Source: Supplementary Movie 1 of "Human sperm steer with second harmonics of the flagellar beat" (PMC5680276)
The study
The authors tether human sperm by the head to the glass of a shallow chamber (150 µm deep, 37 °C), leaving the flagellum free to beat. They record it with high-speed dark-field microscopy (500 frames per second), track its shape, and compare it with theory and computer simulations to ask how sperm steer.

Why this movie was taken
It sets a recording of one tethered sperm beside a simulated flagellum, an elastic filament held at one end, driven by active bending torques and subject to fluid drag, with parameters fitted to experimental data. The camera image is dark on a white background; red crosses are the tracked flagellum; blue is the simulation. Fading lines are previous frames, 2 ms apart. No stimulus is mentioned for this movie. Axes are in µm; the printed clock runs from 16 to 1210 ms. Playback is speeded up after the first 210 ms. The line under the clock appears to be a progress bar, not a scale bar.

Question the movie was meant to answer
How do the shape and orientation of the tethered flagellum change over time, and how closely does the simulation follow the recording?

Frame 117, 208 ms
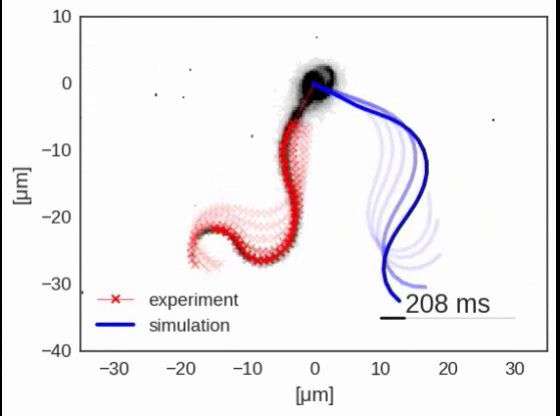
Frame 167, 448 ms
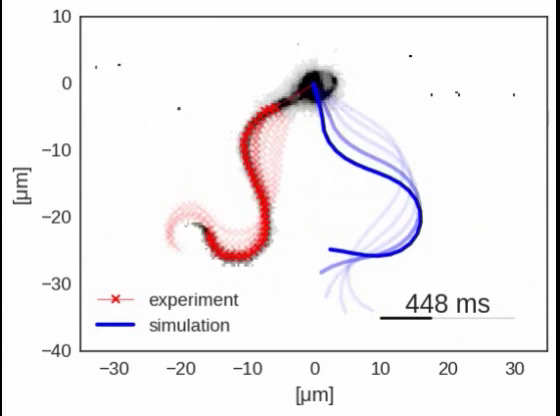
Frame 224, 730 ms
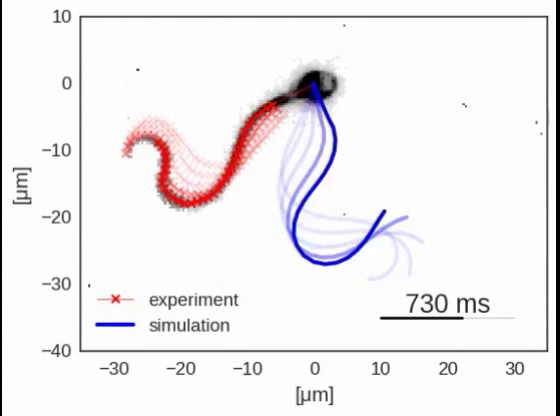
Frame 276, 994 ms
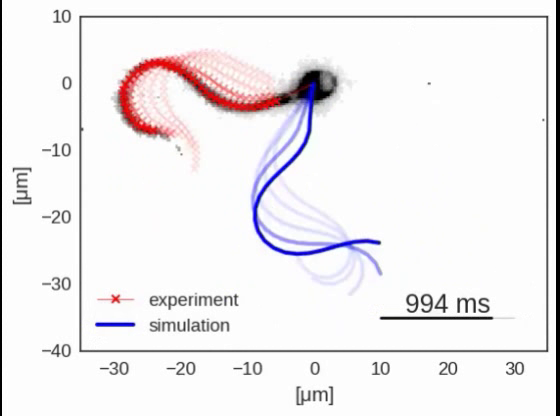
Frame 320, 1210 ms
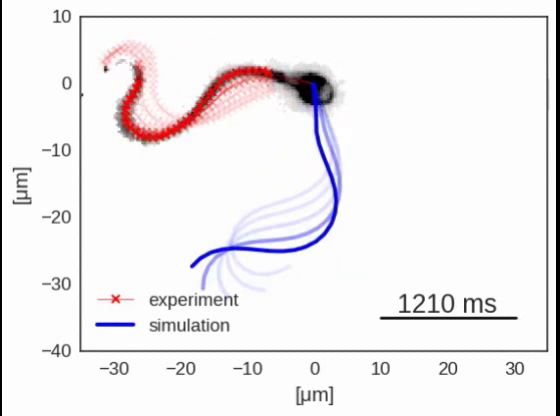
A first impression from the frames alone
One-sided bend rises and falls with turning rate. Seen, as measured in the notes: mean bend is 2-3° before turning, 8-10° at about 50° per second, 15-20° at about 75° per second, 10-15° at 65-70° per second and 8-10° at about 45° per second. Inference: the cell may vary its steering by adjusting a static bend, in addition to any second-harmonic component. The reverse is also possible, because rotation of a loosely held cell through fluid bends the flagellum passively. With five intervals in one cell this is a correlation only.

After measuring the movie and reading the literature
One sperm's tail bends more while turning
In one human sperm held by its head, the average one-sided bend of the tail about doubled when the cell began to rotate, and an approximate fluid-drag calculation suggests that this bend supplied more turning force than the double-frequency part of the beat; whether the cell changes the bend in order to steer was not tested.

A human sperm held by its head pivots slowly while its tail beats about 30 times a second. The first reader proposed that the tail's average one-sided bend rises and falls with the pivoting rate. I retracked the drawn centreline and averaged it by beat phase.

What is seen, in one cell with one onset: the bend is 5-7° while the cell is almost still and 9-16° once clockwise turning starts near 200 ms. Correlation over seven independent windows is 0.91. That is mostly the on/off step: within the turning period it is 0.60 over six windows, not significant, and 0.26-0.69 across analysis choices. The simulated tail, measured identically, turns steadily with 0.3° of bend, so tracing does not create it.

What is calculated: I computed fluid drag on the measured waveform and removed one component at a time. The static bend's average share was about twice the second harmonic's in 18 of 18 variants, and its slope on rotation was the larger in 15 of 18. By window it was larger in seven of seven with a short tail and six of seven with a full-length one. Applied to the simulation, the method correctly credits the harmonic. But it overpredicts turning by some 35° per second in the cell and 20% in the simulation, so shares are rough. Against my reading, second-harmonic intensity at 15 µm correlates 0.89 in seven windows, and the harmonic's phase shifts at onset. With more, shorter windows the bend predicts rotation better.

What is untested: cause. Passive drag looks too small and of the wrong sign, though that estimate is good only to a few degrees. Frequency and amplitude also change at onset, so a general change of beat state remains open. Active steering by the bend is inference.

The paper already knows the phenomenon. It derives rotation from mean curvature, finds a weak, very variable correlation across 35 cells, and says that the two sometimes share a time course, shown in Fig. 3a. It concludes that the harmonic dominates. In this cell mean curvature is 0.34 of the second harmonic at 25 µm and 0.63 at 15 µm, against a published mean of 0.13; these lie in and at the end of the tail of Supplementary Fig. 5. The harmonic is still larger in amplitude, as the paper says.

This is a new case of a known kind. What is left as new is narrow: the cell shown beside the fitted simulation carries a bend which that simulation lacks.

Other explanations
1. Second harmonic sets the rate and the bend is a by-product (the paper's general view). FOR: r=0.89 and partial 0.74 at 15 µm in n=7 windows; harmonic phase shifts at onset; in the paper's cells R=0.91±0.13, n=35; the paper's simulations make a small mean curvature from two harmonics. AGAINST: in this cell intensity gives only 0.39-0.55 at n=16 and 33, against 0.69-0.85 for bend, even with its phase shift fitted; the matched simulation makes only 0.3°; harmonic amplitude falls from 11 to 2-7° as turning starts. About 20%.
2. Passive bending by drag of rotation. FOR: rotation driven from the head would bend the tail the same way, by several degrees at 1 rad/s on an estimate I did not run (inference); short lags are unresolved. AGAINST: fluid moment of the measured beat over stiffness 1.9 nN µm² gives about -1°, against +12°; the simulated tail turns at 50°/s with 0.3°; it needs an outside torque on the head. Weak point: the same moment estimate gives -2.8° for the simulation where 0.6° is drawn, so it is good to a few degrees only. About 10%.
3. Common change of beat state. FOR: at onset frequency falls from 32.7 to 28-30 Hz and bend amplitude rises from 111° to 116-125°. It can coexist with the bend supplying torque, and calcium was not recorded. AGAINST: it does not by itself produce torque. About 20% as the main account of the correlation.
4. Tracking or sampling artefact. AGAINST: simulation control steady to about 0.1° and early step survives thinning. About 5%.
5. Tilt of the beat plane changing the projected bend: cannot be tested in 2D.
Rivals 1 and 3 can coexist with the preferred account, so the figures need not sum to 100.

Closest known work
Nearest: PMC5680276 (source; opened). Same: Fig. 3a shows mean curvature, second harmonic and rotation moving together in another cell, with the torque theory for both. Left as new: for this one cell, the size and timing of the bend, its absence from the fitted simulation, and a torque estimate favouring the bend.
PMC8323821 (Chlamydomonas flagellar apparatus; passages read): rotation linear in static curvature, second harmonic also seen; static curvature taken as fixed.
PMC10004597 (flagellum-driven cargo; passages read): rotation mainly from mean curvature, second harmonics weaker, static curvature reduced by calcium; axonemes and theory, not human sperm.
PMC8249298 (3D beat of human and sea urchin sperm; passages read): asymmetric planar beat gives circles, human mean curvature low; no such time course in the passages read.
PMC6357160 (SpermQ; passages read): cites asymmetric midpiece beating in turning human sperm (Bukatin 2015, not opened).
PMC4354980 (mouse sperm; abstract only): waveform asymmetry dictates circular paths in non-rolling sperm.
Gong et al. 2020, 'The steering gaits of sperm', seen as a reference in a check, not opened.

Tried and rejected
A fixed-frequency sliding fit was discarded because beat frequency drifts (about 33 to 25-27 Hz) and the fit did not recover rotation reliably; it gave bend-rotation correlations (signed) of only -0.42 and -0.19. It was replaced by beat-phase regression, validated on the simulation. Edge artefacts in curvature at the base led me to drop the first 1.5 µm. Movie 3: one script returned nothing, one locked on a false period, and a third tracked blue well but orange is hidden in most early frames, so no Movie 3 number is used and the paper's claim about it was not checked. The fading lines were not decoded for extra 2 ms shapes. A circular-shift null gave a fraction of 0, but it has few independent shifts and I do not lean on it.

